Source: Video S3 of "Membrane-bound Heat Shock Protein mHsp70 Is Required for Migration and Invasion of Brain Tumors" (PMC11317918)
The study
The authors take fresh tissue removed during surgery from patients with brain tumours, mostly glioblastoma, label the heat shock protein Hsp70 on the surface of living cells, and study how cells with and without this label behave, using tissue pieces, cell lines and Hsp70 inhibitors.

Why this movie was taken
It is part of the ex vivo work on untreated patient tissue. One piece of tumour (most likely from the patient coded GAA) is kept in culture and filmed by time-lapse fluorescence microscopy. Green is the staining for membrane Hsp70, using an antibody carrying the dye FITC. Some spots look more cyan; the text does not say for certain whether a nuclear dye is also shown. Single panel: the tumour piece is the large textured area, with culture medium around it. The printed clock runs from 0 to 2 days 19 h 48 min 48 s, in 67 frames, so about 1 h apart. Scale bar 500 µm.

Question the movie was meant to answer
How do the Hsp70-labelled cells of a tumour piece behave over about three days in culture, and does their behaviour change with time or differ between cells?

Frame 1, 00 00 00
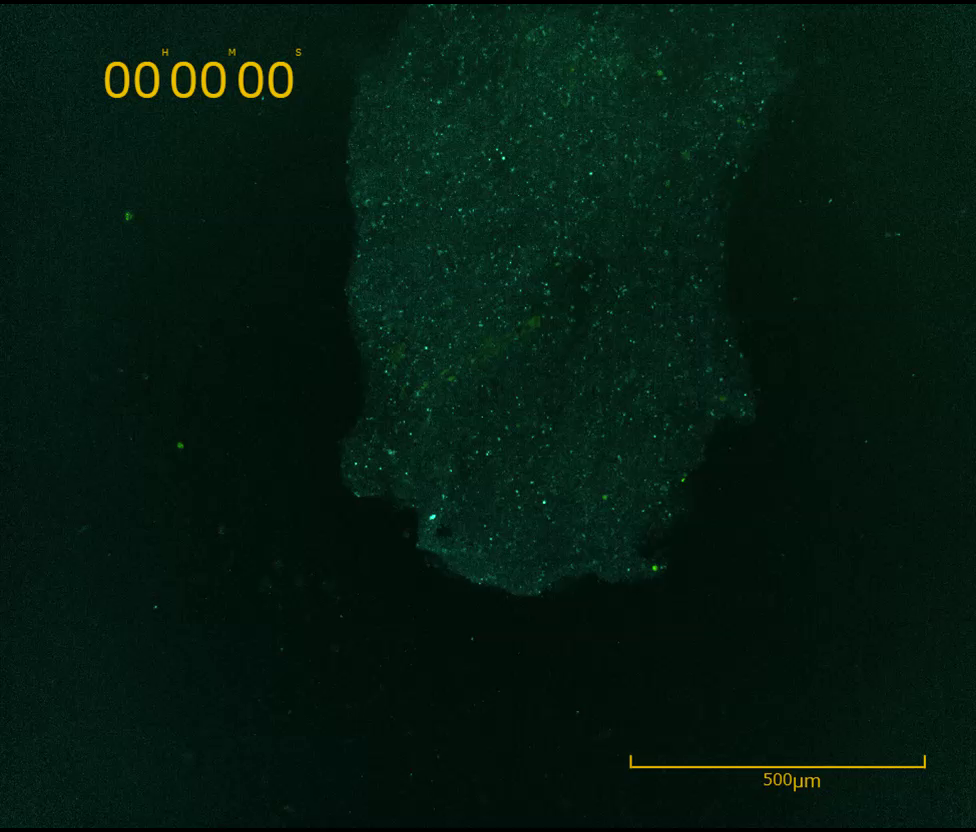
This is a living fragment of human brain tumour, probably glioblastoma, about 0.7 mm wide, cut from its blood supply and now fed only by diffusion from the medium. Such tissue usually mixes malignant glial cells with microglia, macrophages, vessels and dying cells. Hsp70 normally works inside cells as an ATP-driven chaperone that refolds damaged proteins; in many tumours, from other work, some also sits at the plasma membrane, where an antibody can reach it without permeabilising the cell. The FITC antibody should therefore pick out cells displaying surface Hsp70, although dying cells can also take up antibody nonspecifically. The movie asks whether those cells stay put, move, change shape or die over three days.

At the start the fragment is compact, with a sharp cut margin and no evident stream of cells leaving it. Clear FITC signal is sparse: a few compact, cell-sized spots lie at or near the free edge, a faint oblique band of patches runs through the interior, perhaps deeper cells or a vessel, and a couple of isolated bodies lie in the medium, probably shed during dissection. The far more numerous fine speckles differ spectrally and could be nuclei, debris or autofluorescence. A single frame cannot show motility or viability.

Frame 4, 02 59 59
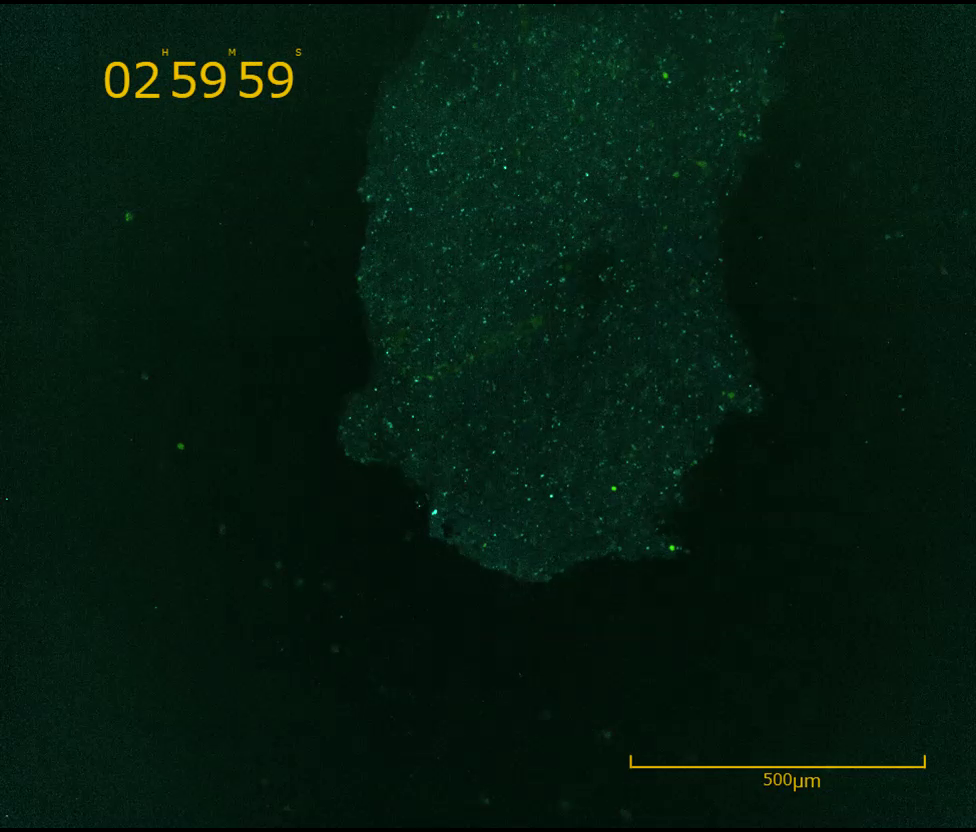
The fragment is slowly deforming as a whole, probably as freshly cut tissue relaxes its stored tension and its cells pull on one another. Over three hours its lower tip draws in by about 20 µm, the spur that carries the bright corner cell by about 45 µm, and the protruding lobe on one side swings up along the flank by some 45 to 60 µm, while two labelled bodies in the medium stay fixed, so the whole field is not drifting. Much of the movement comes in the first hour, when even the upper tissue shifts about 10 µm sideways and toward the lower end and then rests; settling of the piece on its support therefore probably adds to contraction.

The clearest Hsp70-labelled cells in the lower part ride along with it: the one at the lower corner shifts about 45 µm together with its tip of tissue, and an interior one about 20 µm, much like the unlabelled-looking speckles beside it. That is passive transport, not yet migration.

Several labelled cells brighten, mostly in the first hour or two, while one at the margin fades. Continued antibody binding, more surface Hsp70, loss of membrane integrity or movement into focus could each explain the gain. No labelled cell visibly leaves the fragment.

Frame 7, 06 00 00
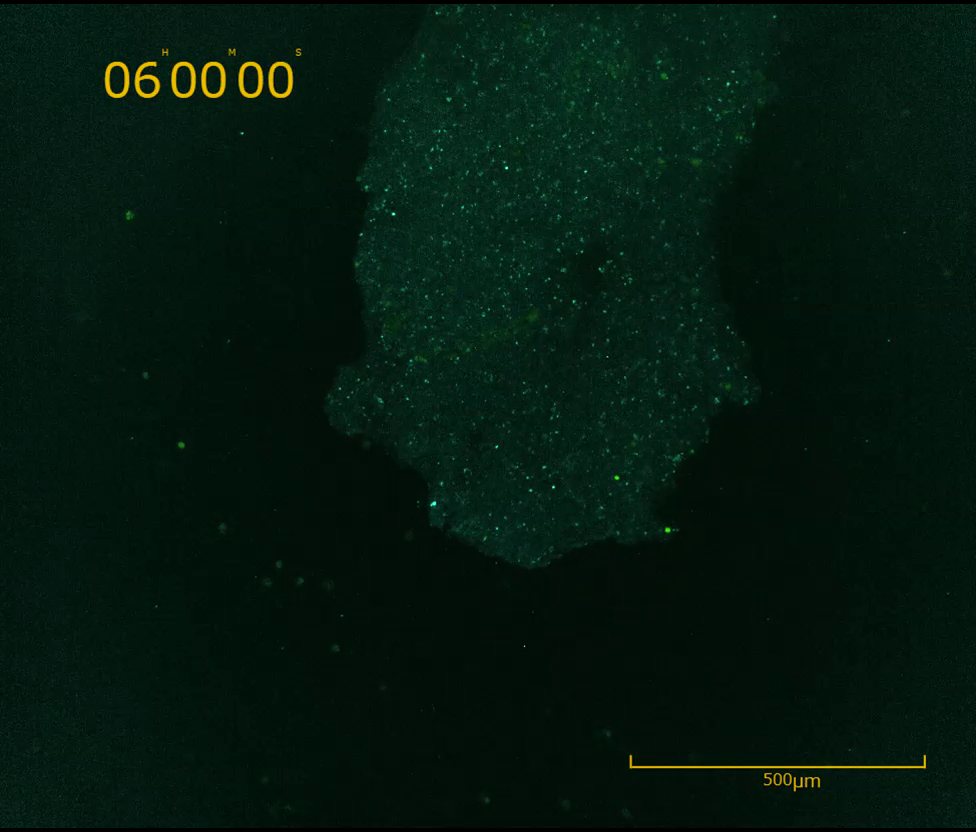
The fragment keeps compacting toward its upper part, its lower half moving 5 to 6 µm per hour for two hours and only about half as fast upward in the third, as expected if cut tissue is relaxing toward a new balance of forces. Its lower tip rises about 25 µm while speckles near the upper end and bodies in the medium hardly move. The lobe on the side away from the bright corner cell swings upward and about 20 to 25 µm outward, so the piece is bending or rotating locally, not shrinking evenly. A hole some 15 to 20 µm wide beside the lower margin opens to the edge as a slit and narrows, so the tissue around it is drawing its walls together.

The two brightest lower Hsp70-labelled cells stay compact and still ride with their tissue, about 30 µm at the corner and 17 µm inside. Another, near the upper end, dims progressively, perhaps through antibody internalisation or shedding, bleaching, or leaving focus.

One bright speckle of the spectrally different class appears near the margin, then seems to shift about 25 µm against its neighbours within an hour: possibly a motile cell, but a loose particle or two separate objects would look the same.

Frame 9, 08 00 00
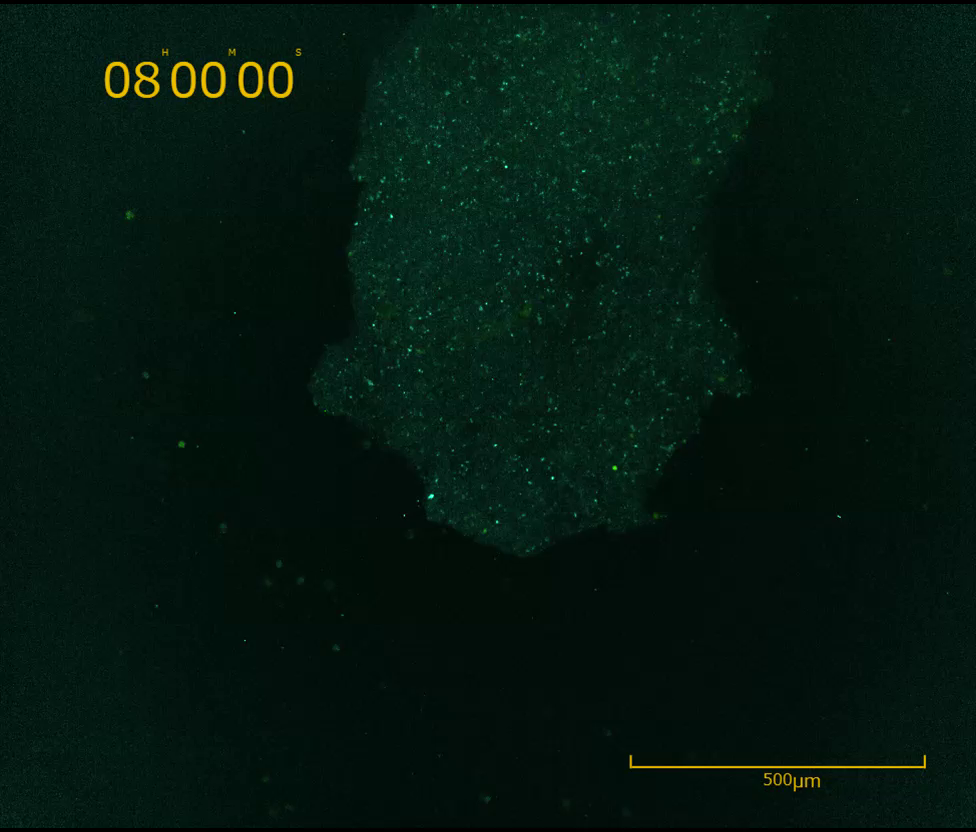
The fragment keeps deforming: after the slower hour its lower half returns to about 7 µm per hour, so relaxation is not simply running down to rest. The lower end rises about 25 µm and leans toward the side lobe, which again swings upward and outward by some 25 to 40 µm. The slit beside the lower margin closes by 8 h, which fits tissue contracting around it. Shed bodies in the medium stay put, so the piece itself is bending or sliding; active cell traction, residual tension and slipping on its support all remain possible.

The two brightest lower Hsp70-labelled cells now diverge. The corner cell drops to a faint, blurred signal, mostly in the first hour, as it moves about 30 µm with its tip; the interior cell stays bright and compact, moving about 17 µm. General bleaching cannot explain this contrast. The tip probably tilts out of focus, though antibody loss or internalisation, or cell damage, could also dim it. Neither cell clearly migrates independently of its tissue.

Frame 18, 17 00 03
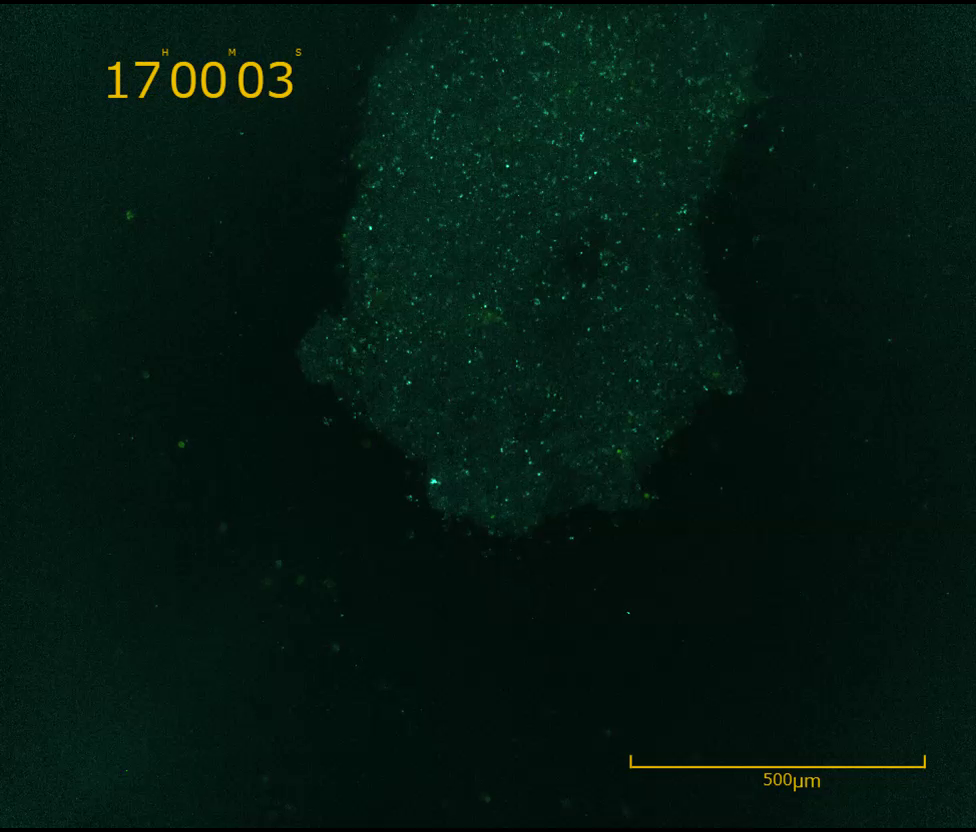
The fragment reaches a mechanical near-balance and then starts releasing small bodies from its edge, at least one of which is already crawling. Most of the lower end's 35 µm retraction and the lobe's upward swing happen by about 12 h, after which the outline holds. From about 12 to 14 h, and more clearly by 16 to 17 h, small bodies of the spectrally different class appear just outside several stretches of margin, some about 50 to 60 µm away. Where the upper margin has barely receded, they lie beyond its earlier position, so retraction alone cannot have left them behind. One can be followed: just off the lower margin on the lobe side it moves about 35, 15 and 20 µm in the three hours from 14 to 17 h, while the tissue beside it holds still. That favours a motile cell, perhaps a microglial or tumour cell; many of the others could still be loosened dying cells or debris.

The interior Hsp70-labelled cell stays bright until about 14 h, then dims gradually to roughly 60% of its earlier signal by 17 h, still near its original neighbours. From 16 h a faint, speckled, weakly labelled patch appears against it; fragmentation, label passing to a neighbouring phagocyte, antibody loss or a focus change could explain both. The corner cell almost vanishes at 12 to 14 h and partly regains signal afterwards, favouring focus for its dimming. Neither is seen leaving the tissue.

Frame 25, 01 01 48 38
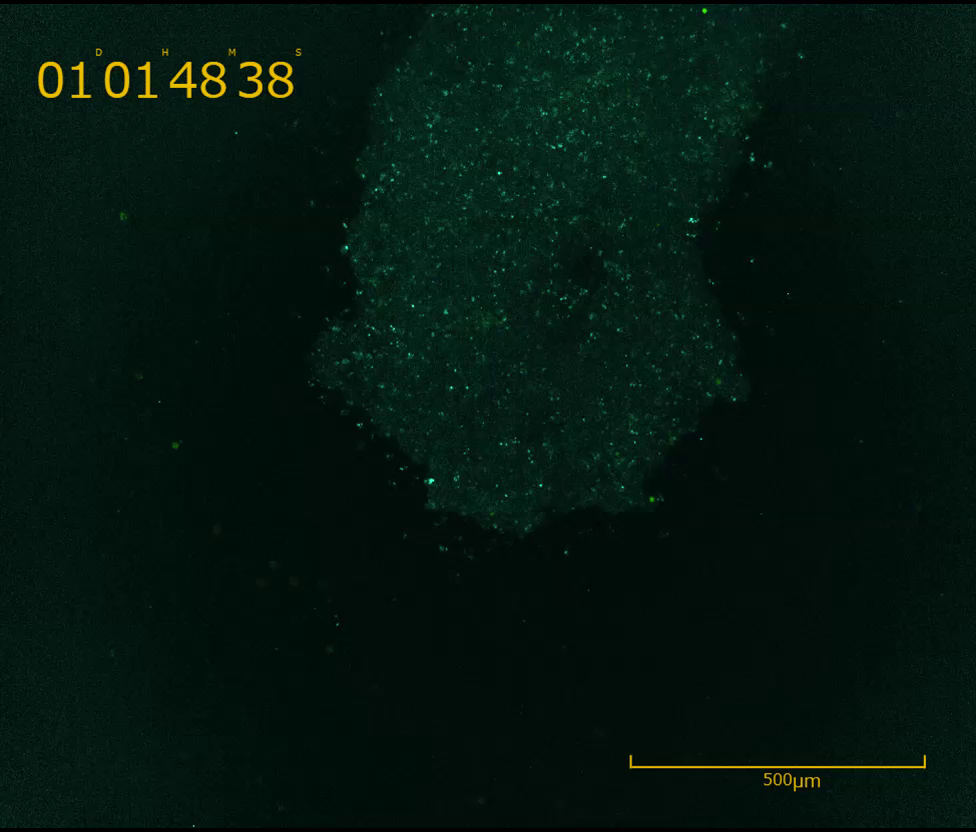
The fragment now holds its shape and loosens at the surface, most likely because single cells are moving through its margin. One bright speckle of the spectrally different class can probably be followed: it sits just inside the flank above the side lobe at 17 to 18 h, reaches the edge by 19 to 20 h, and lies just outside at about 24 h, some 45 µm along at 10 to 20 µm per hour, then stops advancing. Neighbouring tissue barely moves, so this favours active migration over shedding, although the crossing itself falls near a gap of about 2 h 48 min in the recording. More bodies now fringe most of the margin, while the lobe draws in by about 25 to 35 µm and its rim turns ragged.

The clear Hsp70-labelled cells behave differently. The corner cell regains about twice its earlier signal and moves only 10 to 20 µm with its tissue, and the one near the flank corner also brightens slowly in place. Another bright, round cell comes into view at the upper edge of the field between 19 and 23 h; the tissue carries it in, so it has not newly gained surface Hsp70. The interior cell fades further, with weakly labelled specks beside it at 18 to 20 h. More surface Hsp70, antibody entering a damaged cell, or focus could explain the gains. The migrants' Hsp70 status remains unclear.

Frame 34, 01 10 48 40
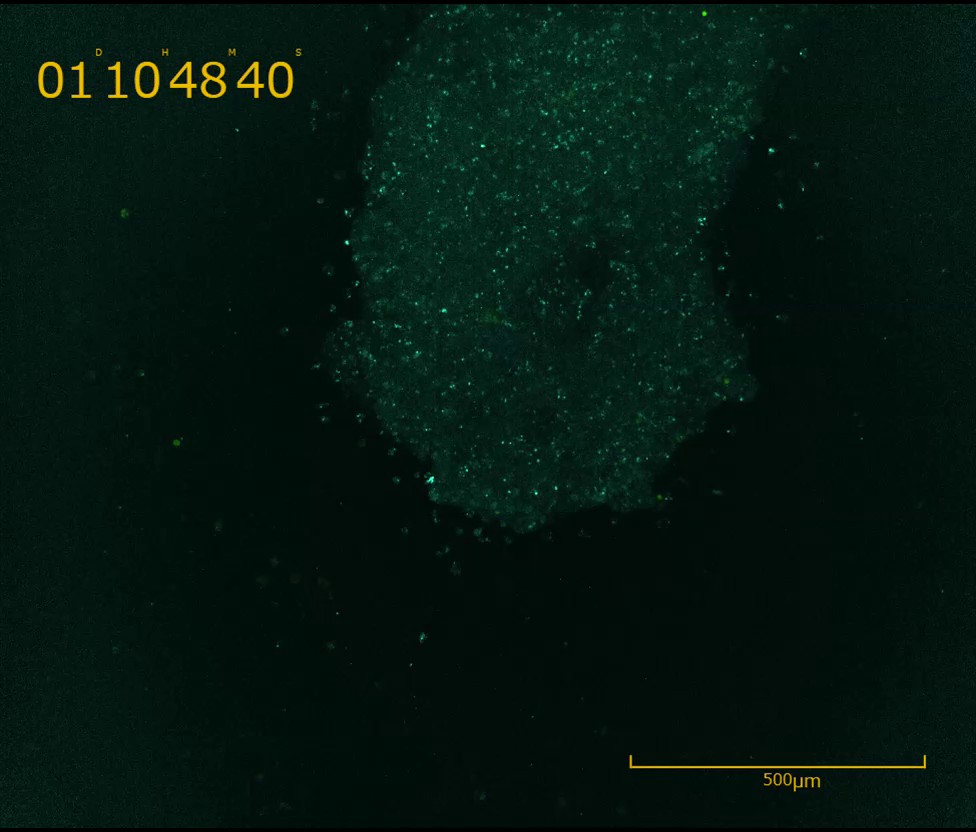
The fragment has become a source of emigrating cells, and one can now be followed well into the medium. It starts just off the lower margin and, from about 29 to 34 h, moves outward by roughly 120 µm, about 20 to 25 µm per hour on average but in bursts, from some 8 to over 40 µm in a single hour. The lower margin and shed bodies barely move, so active crawling fits better than retraction or drift. Others lie 50 to 120 µm out along both flanks, while the lobe draws in slightly and frays as cells probably leave it.

Several emigrants now appear as faint bodies, roughly 10 to 15 µm across, holding brighter specks. This weakens my debris reading; the specks may be granules or lysosomes as readily as nuclei. Microglia, macrophages or tumour cells remain candidates.

The clear Hsp70-labelled cells still do not join them. The upper one stays bright and in place; the corner cell shifts only about 12 µm and fades unevenly to about half its signal, through antibody loss, internalisation or focus. The emigrants may still carry weak surface Hsp70.

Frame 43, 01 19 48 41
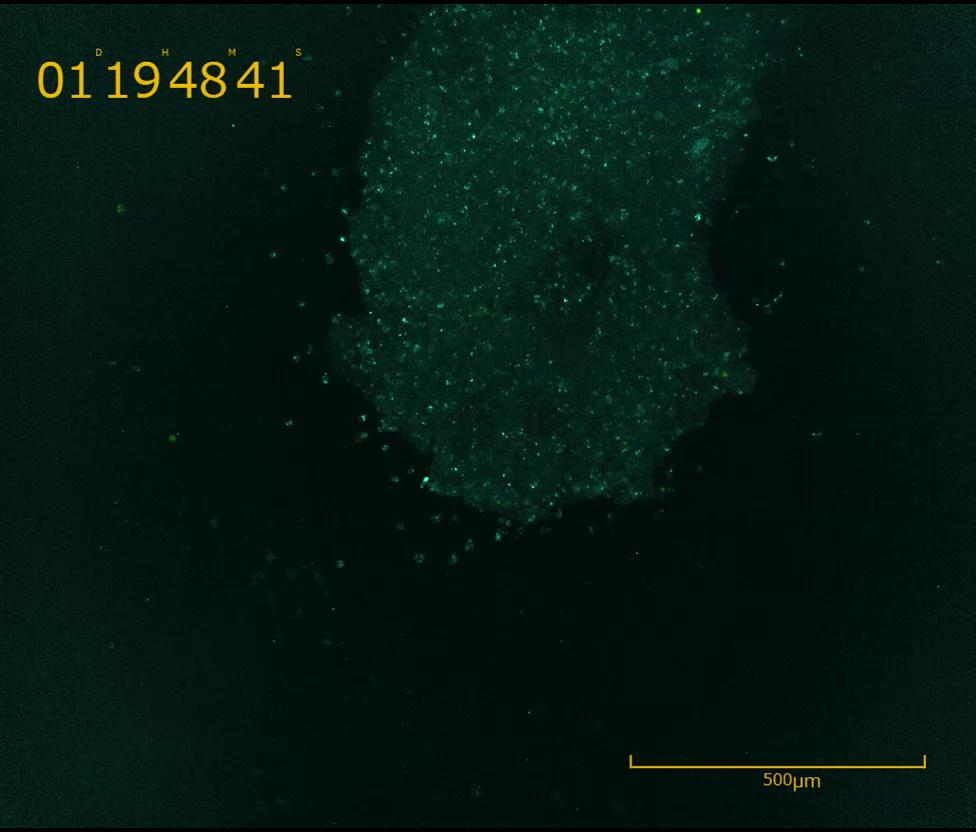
The fragment keeps releasing cells, and their paths now look more exploratory than straight outward. The tissue outline barely changes beyond a slight lobe retraction, so the spreading is not caused by a receding margin. Along the lobe-side flank, bodies now lie some 100 to 130 µm out; on the opposite side a few lie near 250 µm, if they came from this fragment.

The lower cell I followed does not continue outward. It turns back, stretching out as it moves about 55 to 60 µm toward the tissue in one hour and about 30 µm more in the next, then lingers there for about two hours. It is the only bright body in that stretch of medium at the turn, so a real reversal is the best reading; later it comes among similar cells and can no longer be told apart. Such wandering is typical of microglia or macrophages in other work, but migrating tumour cells also reverse.

Two bright bodies on the margin stay put, so not every cell there emigrates. The clear Hsp70-labelled cells also stay: the upper one remains bright, while the corner cell is now very faint. Low motility or damage could hold them there.

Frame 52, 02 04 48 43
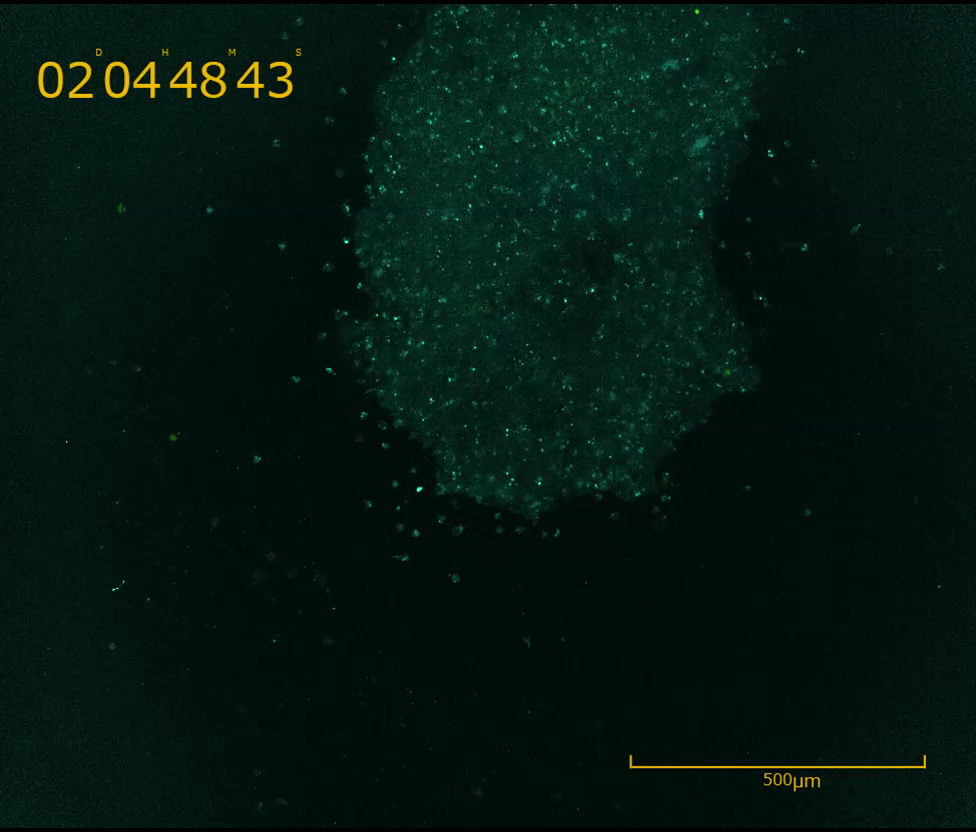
The fragment keeps supplying migrants while its tissue stays nearly still, and the emigrants now form a wider, thinner halo. The lobe draws in only about 15 µm, yet more cells fringe the lower margin, and a few along the lobe-side flank lie about 250 µm out, roughly twice the reach there nine hours earlier. One or two bodies linger for several hours about 160 to 200 µm from that flank, shifting direction from hour to hour before one appears farther away. If they are the same cells, this fits crawling with pauses and turns better than steady outward flow.

One of the two bright margin bodies that seemed fixed slowly separates, leaving a gap of about 30 µm, partly because the tissue edge withdraws. The other stays.

The clear Hsp70-labelled cells remain nonmigratory: the upper one is bright and in place, the corner cell barely detectable. The shed FITC-bright bodies also hold position, arguing against drift. Emigrant identity is still unresolved.

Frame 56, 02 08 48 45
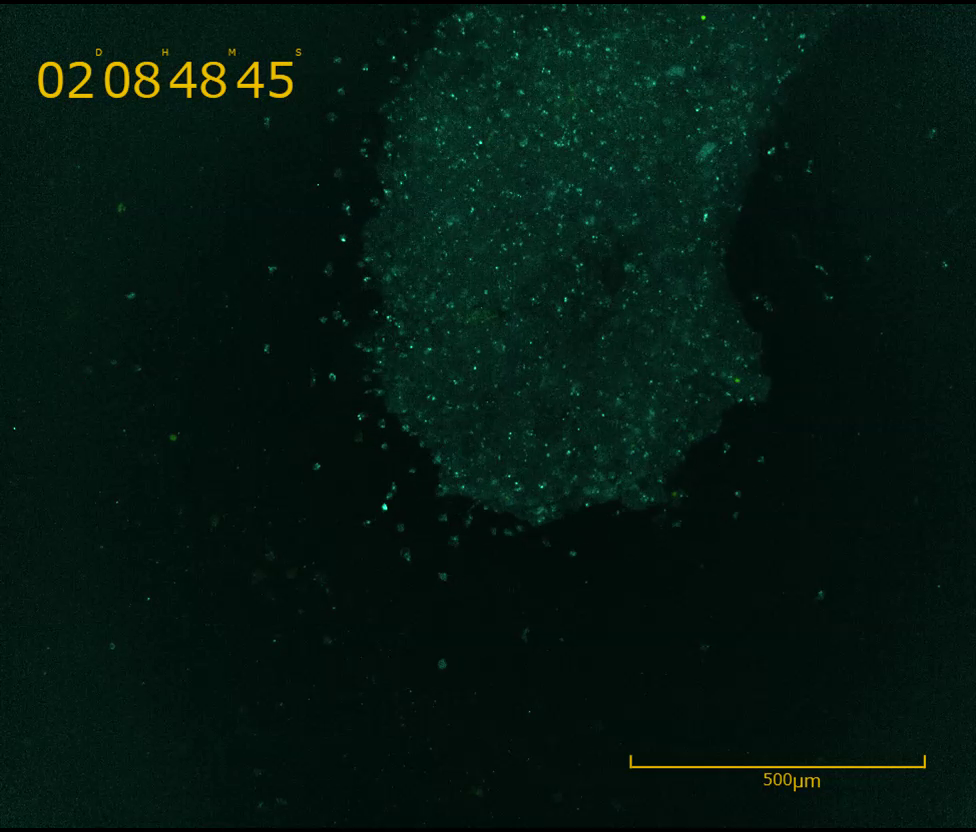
The fragment starts moving again while its emigrants keep roaming, so tissue mechanics and single-cell migration now run side by side. Tissue landmarks shift about 10 to 18 µm away from the lobe side and toward the lower end, mainly in the first and last hours, while the lobe draws in by roughly 30 µm. Shed bodies stay fixed, so the piece itself is bending or sliding; part of the wider gap on the lobe-side flank therefore comes from the receding margin.

Crawling is clearest in a bright body just off the lower margin: it first shifts slightly back along the tissue, then heads outward, ending about 65 µm away. Another, roughly 250 µm beyond the lower margin, travels about 60 µm sideways, then nearly stops. Turns and pauses fit self-directed motility better than drift.

The clear Hsp70-labelled cells still only ride with their tissue. The one at the flank corner brightens nearly twofold in the first hour, and the lower corner cell, barely detectable before, partly returns. Both gain signal as their tissue shifts, so refocusing is likely, though more surface Hsp70 or antibody entry remains possible.

